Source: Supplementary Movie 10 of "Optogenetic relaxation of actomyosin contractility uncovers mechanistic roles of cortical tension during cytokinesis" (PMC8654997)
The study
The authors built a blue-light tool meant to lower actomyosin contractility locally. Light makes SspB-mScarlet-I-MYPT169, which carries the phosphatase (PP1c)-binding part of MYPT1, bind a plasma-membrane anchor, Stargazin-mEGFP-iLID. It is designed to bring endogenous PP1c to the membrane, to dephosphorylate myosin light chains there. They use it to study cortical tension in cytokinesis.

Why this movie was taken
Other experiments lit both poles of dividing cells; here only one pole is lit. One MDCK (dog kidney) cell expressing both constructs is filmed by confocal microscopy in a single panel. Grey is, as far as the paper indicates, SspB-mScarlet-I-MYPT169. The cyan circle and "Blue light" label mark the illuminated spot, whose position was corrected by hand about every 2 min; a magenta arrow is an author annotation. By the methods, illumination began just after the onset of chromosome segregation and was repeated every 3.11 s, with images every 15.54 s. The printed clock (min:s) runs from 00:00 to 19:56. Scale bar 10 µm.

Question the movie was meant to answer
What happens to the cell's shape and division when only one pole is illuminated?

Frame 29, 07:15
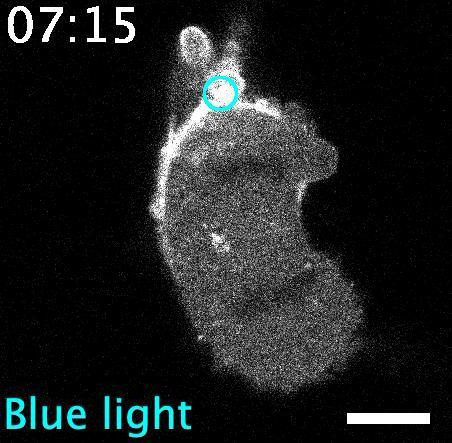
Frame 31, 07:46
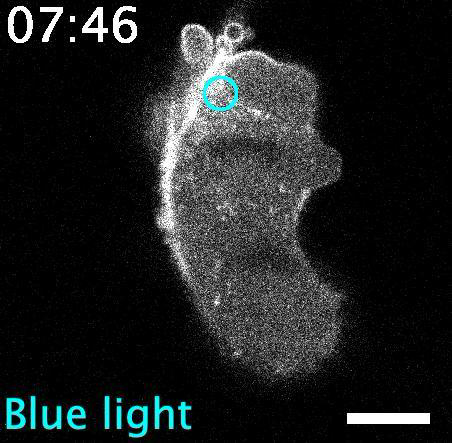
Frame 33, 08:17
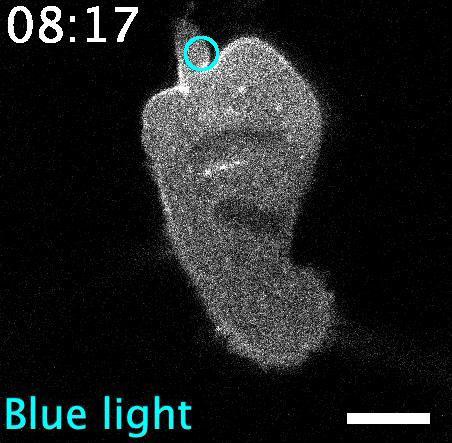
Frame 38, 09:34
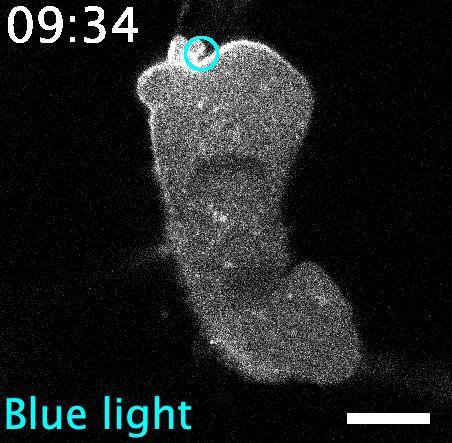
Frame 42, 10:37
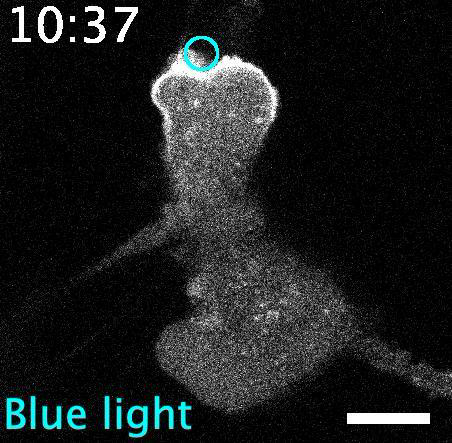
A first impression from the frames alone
Constant one-pole recruitment gives large reversals of flow, and the lit half ends up nearly emptied. Seen: the lit half gains from about 07:00 to 08:17, loses after 09:03, gains from 12:25 to 15:32 and collapses from 15:47 to 18:23. Chromosome masses confirm the reversals up to about 14:45. Established: in other dividing cells unequal polar contractility can drive shape oscillation. The unexplained part is the sign. A persistently softened pole should act as a sink, yet the lit half twice drains and finishes smaller in focus. Inference: emptied cortex may compact or rebuild enough actomyosin to outcompete local PP1c, or curvature (Laplace) pressure may favour emptying the smaller lobe.

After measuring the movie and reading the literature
Half-lit dividing cell sloshes back and forth
When one end of this dividing cell is lit with a tool meant to soften it, contents and chromosomes slosh from end to end; the paper already shows this, and the apparent final emptying of the lit end cannot be told apart from that end leaving the focal plane.

The tests this claim most needs, 3D volume and myosin or actin reporters, cannot be run: there is one cell, one plane and one channel.

What is seen is real sloshing. In this cell the lit side's share of the area goes from 0.49 at 06:28 to about 0.69 at 08:01, 0.40 at 11:08 and 0.72 at 14:14, almost independent of threshold. Both chromosome masses travel with it by about 11 µm, where they can be seen. All three transfers up to 14:14 therefore hold in direction. The same split stays within 0.47-0.58 in the Movie 9 control-pole and dark cells. The size of the 12:10-12:25 step is inflated by a change of view: fibres vanish and chromosomes reappear in one interval.

'Constant recruitment' is wrong. Four times the reporter drops from the membrane in a step and rebinds; Movie 9's lit cells show the same sawtooth. The authors moved the spot by hand every 2 min; a pause in light then is my inference. The lapses do not predict direction. After 14:14 the spot also overlies the lobe interior.

'Nearly emptied' is not established. In-focus area nearly halves after frame 52 and in-plane signal falls, while the unlit side shows no matching gain. Lobes blur in turn and cortex appears face-on. Lobes leaving the plane would do this, but bleaching adds to the loss, and real shrinkage is possible: above the shifted neck the lit lobe is roughly 39% of the in-focus area at frame 71, while the fixed cut still gives 65% or more.

The puzzle of sign is already answered in the source as a proposed mechanism. One pole was lit to reproduce an earlier one-pole ablation and drug result. Figure 5a shows this cell with alternating arrows, 5b counts outcomes, and 5c attributes the return stroke to bleb retraction. That cause is untested in this movie. Counted against it, about 1 of 9 controls also oscillates strongly, and about 3 of 11 against that is not significant (p = 0.59; pooled controls 1 of 32, p = 0.045). Laplace pressure alone would not refill the narrower lobe, as happens from 12:25. Cortical rebuilding is compatible but unmeasured.

Figure 4 and Supplementary Figures 8-9 add controls and a force balance only. What remains beyond the paper is the period after 14:14 and a technical caution about lapses. The finding is ordinary and in the source.

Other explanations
1. Illumination lapses set flow direction. For: 4 step losses of recruitment. Against: the lapse at 33 precedes a drain, that at 49 a gain, those at 15 and 25 no clear switch to draining; Control-pole has 8 lapses and stays at 0.47-0.57. That control lacks MYPT, so it does not test loss of phosphatase recruitment itself. About 10%.
2. All reversals are focus artefact. For: view jump at 49, smaller at 33; substrate-level plane around 10:06-12:10; in-plane signal dips to 3.6-3.7M then. Against: the runs 06:28-08:01 and 12:25-14:14 are without such a jump and carry both chromosome bands. About 5%.
3. Spontaneous oscillation unrelated to light. For: about 1 of 9 controls; p = 0.59. Against: bleb formed at the lit pole first (Fig. 5a); 0 of 23 dark and both-pole OptoMYPT cells. About 20% for this one cell, and still the known oscillation.
4. Emptied cortex rebuilds actomyosin and outcompetes PP1c. Rim/interior rises during the drain (1.41 to 2.18), so the recruiter is not lost then, though crowding of membrane could cause this. No reporter: untested; compatible with the main explanation.
5. Laplace pressure alone. Against: the narrower lit lobe refills 12:25-14:14 (max width 132 to 193 px), so another term is needed.

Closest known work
PMC8654997 (opened): nearest; same cell, reversals and mechanism. Left over: the period after 14:14 and the lapses, neither a biological finding.
Sedzinski et al. 2011 Nature (not opened; known here through PMC8654997 and PMC8490981): one-pole laser ablation or actin drug gives the oscillation.
PMC8490981 (opened in passages): cites Sedzinski for HeLa shape oscillations with only sometimes failed cytokinesis; no one-pole softening in those passages.
PMC9928585 (opened in passages): optogenetic actin changes at one pole alter fly SOP daughter size; steady bias, no oscillation in passages returned.
PMC6784142 (opened in passages): review citing Sedzinski; no detail.
PMC8065111, PMC5673306 (opened in passages): cytokinetic cortex, no closer.

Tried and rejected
Fixed mid-axis cut: unreliable after about frame 56 because the unlit lobe blurs and the neck moves. Masks at 44-48 include the fibre bundle, overstating lit area, and the caption mask clips the lower lobe. At frame 48 the automatic mask lost one lobe (25.8k px); rejoined in a check. Dark-band tracking is noisy before frame 25 and after 65. Edge blur is inflated by bright rims at 44-48 (11.4 there with a sharp image), so it is weak on its own for the late lit lobe. Integrated signal is clipped by saturation and mixes bleaching with defocus, so its fall alone does not prove z-motion. Movie 9 OptoMYPT-pole fraction failed after the lobes parted. Lapses as a driver: inconsistent sign. Correction: nine literature searches were made, not seven; none found a closer result.

